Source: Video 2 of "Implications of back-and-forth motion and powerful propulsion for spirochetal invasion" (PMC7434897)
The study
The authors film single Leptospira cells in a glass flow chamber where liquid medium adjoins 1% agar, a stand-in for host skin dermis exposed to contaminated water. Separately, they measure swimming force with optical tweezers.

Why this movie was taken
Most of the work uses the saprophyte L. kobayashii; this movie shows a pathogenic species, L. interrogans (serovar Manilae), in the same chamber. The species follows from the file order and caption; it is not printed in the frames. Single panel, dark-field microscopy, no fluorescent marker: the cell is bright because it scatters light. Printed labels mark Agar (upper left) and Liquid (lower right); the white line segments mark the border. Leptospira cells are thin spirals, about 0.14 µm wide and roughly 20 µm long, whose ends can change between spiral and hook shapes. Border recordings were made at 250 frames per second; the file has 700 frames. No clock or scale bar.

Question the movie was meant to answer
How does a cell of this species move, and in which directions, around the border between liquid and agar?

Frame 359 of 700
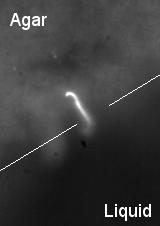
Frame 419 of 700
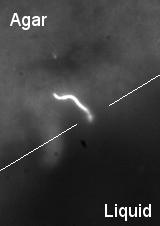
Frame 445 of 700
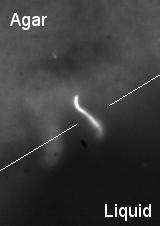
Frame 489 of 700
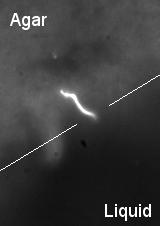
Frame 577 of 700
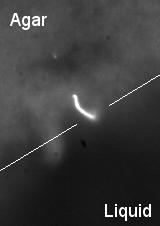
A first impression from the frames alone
The front end's shape seems to track travel direction: smooth hook in retreat, kinked or beaded in advance and hold. Seen in the frames: the front is a smooth arch at 340-359 just before the backward slide, and a smooth hook at 439-459 during the clearest withdrawal. It is kinked or beaded at 180-183 during advance and at 489-539 during re-entry and hold. At 439 the rear, then leading, shows two bright knots in line while the front has none, which fits a swap of end shapes. The notes left spiral versus hook unassigned frame by frame and did not compare shape with direction across the movie. Established: reversal without a turn is linked to switching of end shapes in Leptospira. Inference: the same switch may operate against the gel. Knots could also come from projection, and the smooth front at 559-577 came without a confirmed withdrawal.

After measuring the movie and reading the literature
Front-end shape changes, but does not follow direction
In one Leptospira cell filmed once, the gel-facing end switches between smooth and kinked, but most forward-moving, still and backward-moving frames alike show a smooth end, so shape does not reliably give direction and a weak link cannot be ruled out from one clear retreat.

This is one L. interrogans cell in one movie with one large whole-cell retreat, too little to establish or exclude a link between end shape and direction. Whether the gel end is a spiral or a hook, and what causes what, could not be tested.

Leptospira reverses without turning. A spiral front with a hooked rear swims; like ends spin in place (PMC8837006; source Fig. 1B). The first reader suggested the gel-facing end shows this: smooth in retreat, kinked in advance and hold.

The shapes are seen: smooth arch near 340, smooth hook at 439-461, knots at about 471-545, smooth at 549-559, kinks by 585-601. The 463-547 contrast survives clipping the brightness; the later one does not.

Direction is not reliably tracked. In shuffled scoring the front was kinked in 4 of 12 advancing, 4 of 20 holding and 1 of 9 retreating frames. Over the border period r is 0.12, shift p 0.15. Using the authors' rule that both ends and centroid move together, 1 of 3 advancing, 0 of 3 retreating and 2 of 8 holding runs were kinked. That leans the reader's way (34% against 13% of frames), and frames 401-603 alone correlate better (r 0.27; 0.67 with shape six frames late, p 0.07). But that is about two cycles picked after looking.

The two long holds argue most against tracking. The tip sits within one pixel of the same place, speed is near zero, yet the front is smooth in one and knotted in the other. The arch at 340-359 is no warning of retreat, since the front was smooth from about 201, including a small advance. At 545-571 the front folds while the rear stays, a false reversal by Fig. S3A. The rear's knots rise at 433-439, after backing began near 425, and recur in the first hold.

In liquid, Video 6 shows the swap plainly (1 of 1; swing 12/47 deg, then 43/13). At the gel, Video 1 shows no link but with a metric that only partly passed its control; Video 3 is saturated.

The paper's Fig. 2B pictures a wavy agar end in another species, plainer when most withdrawn but also wavy while backing, with no scoring. The likeliest reading, inferred, is ordinary end-shape change in an end partly held by gel. What remains as a lead is order: in one re-entry motion turned at about 449-455 and kinks came at 465-473.

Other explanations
1. The known spiral-front/hook-rear swap accompanies each reversal at the gel (about 0.3). For: established rule; Video 6; the 425-545 cycle; Fig. 2B. Against: advances at 321-345 and 449-461 have a smooth front; backing precedes rear knots; 2 of 3 strict advancing runs are not kinked on the main metric. Not testable here: both ends swing 40-53 deg (p90) in liquid, so ends could not be named.

2. Projection or gyration phase alone (about 0.05 for 497-545; likely for liquid frames and isolated rear knots). For: liquid kinks flicker. Against: these knots persist through about 25 distinct frames.

3. Focus or saturation alone (about 0.05). For: front peaks are 68-97% saturated in 201-345 and 38% in 497-547; clipping nearly doubles the 321-345 wiggle (0.058 to 0.107); after about 605 beading coincides with defocus. Against: the 463-547 contrast survives clipping.

4. Passive moulding by a fixed gel channel, low: same tip place and similar bend (56, 49 deg), different texture.

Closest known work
Nearest opened: PMC8837006 (review). Same: spiral/hook set by gyration sense; Spiral-Hook swims, like-ended cells rotate without migration (L. interrogans); more switching in viscous media; reversal at the liquid-gel interface; timing of the two ends named as open. Differs: no end-shape-against-direction score at the gel in the passages read. Left as new: only an unproven order (shape after motion) in one event.
PMC7434897 (source, opened): rule and Fig. 2B stills, no scoring.
PMC5953323, PMC7419657: search listing only.
Takabe 2017 (Microbiology), the primary study on cell shape and swimming in viscous media, was cited there but not found in the open search and not read.

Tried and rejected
- Intensity beading: limited by saturation.
- Ridge wiggle: separates visible 463-547 kinks, but mixed on Video 6: left/right 0.126/0.108 before the turn (p 0.001, right sense), 0.126/0.136 after (p 0.48). Its nulls are weak.
- Video 1: wiggle correlated with depth, rho -0.49, not with velocity; unexplained, frames not independent.
- Tip-angle swing: passes Video 6, cannot separate ends in the main movie.
- Gyration spectrum: no dominant peak in liquid; no time base.
- Clipping, three-point velocity and circular-shift controls were added on re-check: they weakened the 549-601 contrast and showed a lean towards the first reader.

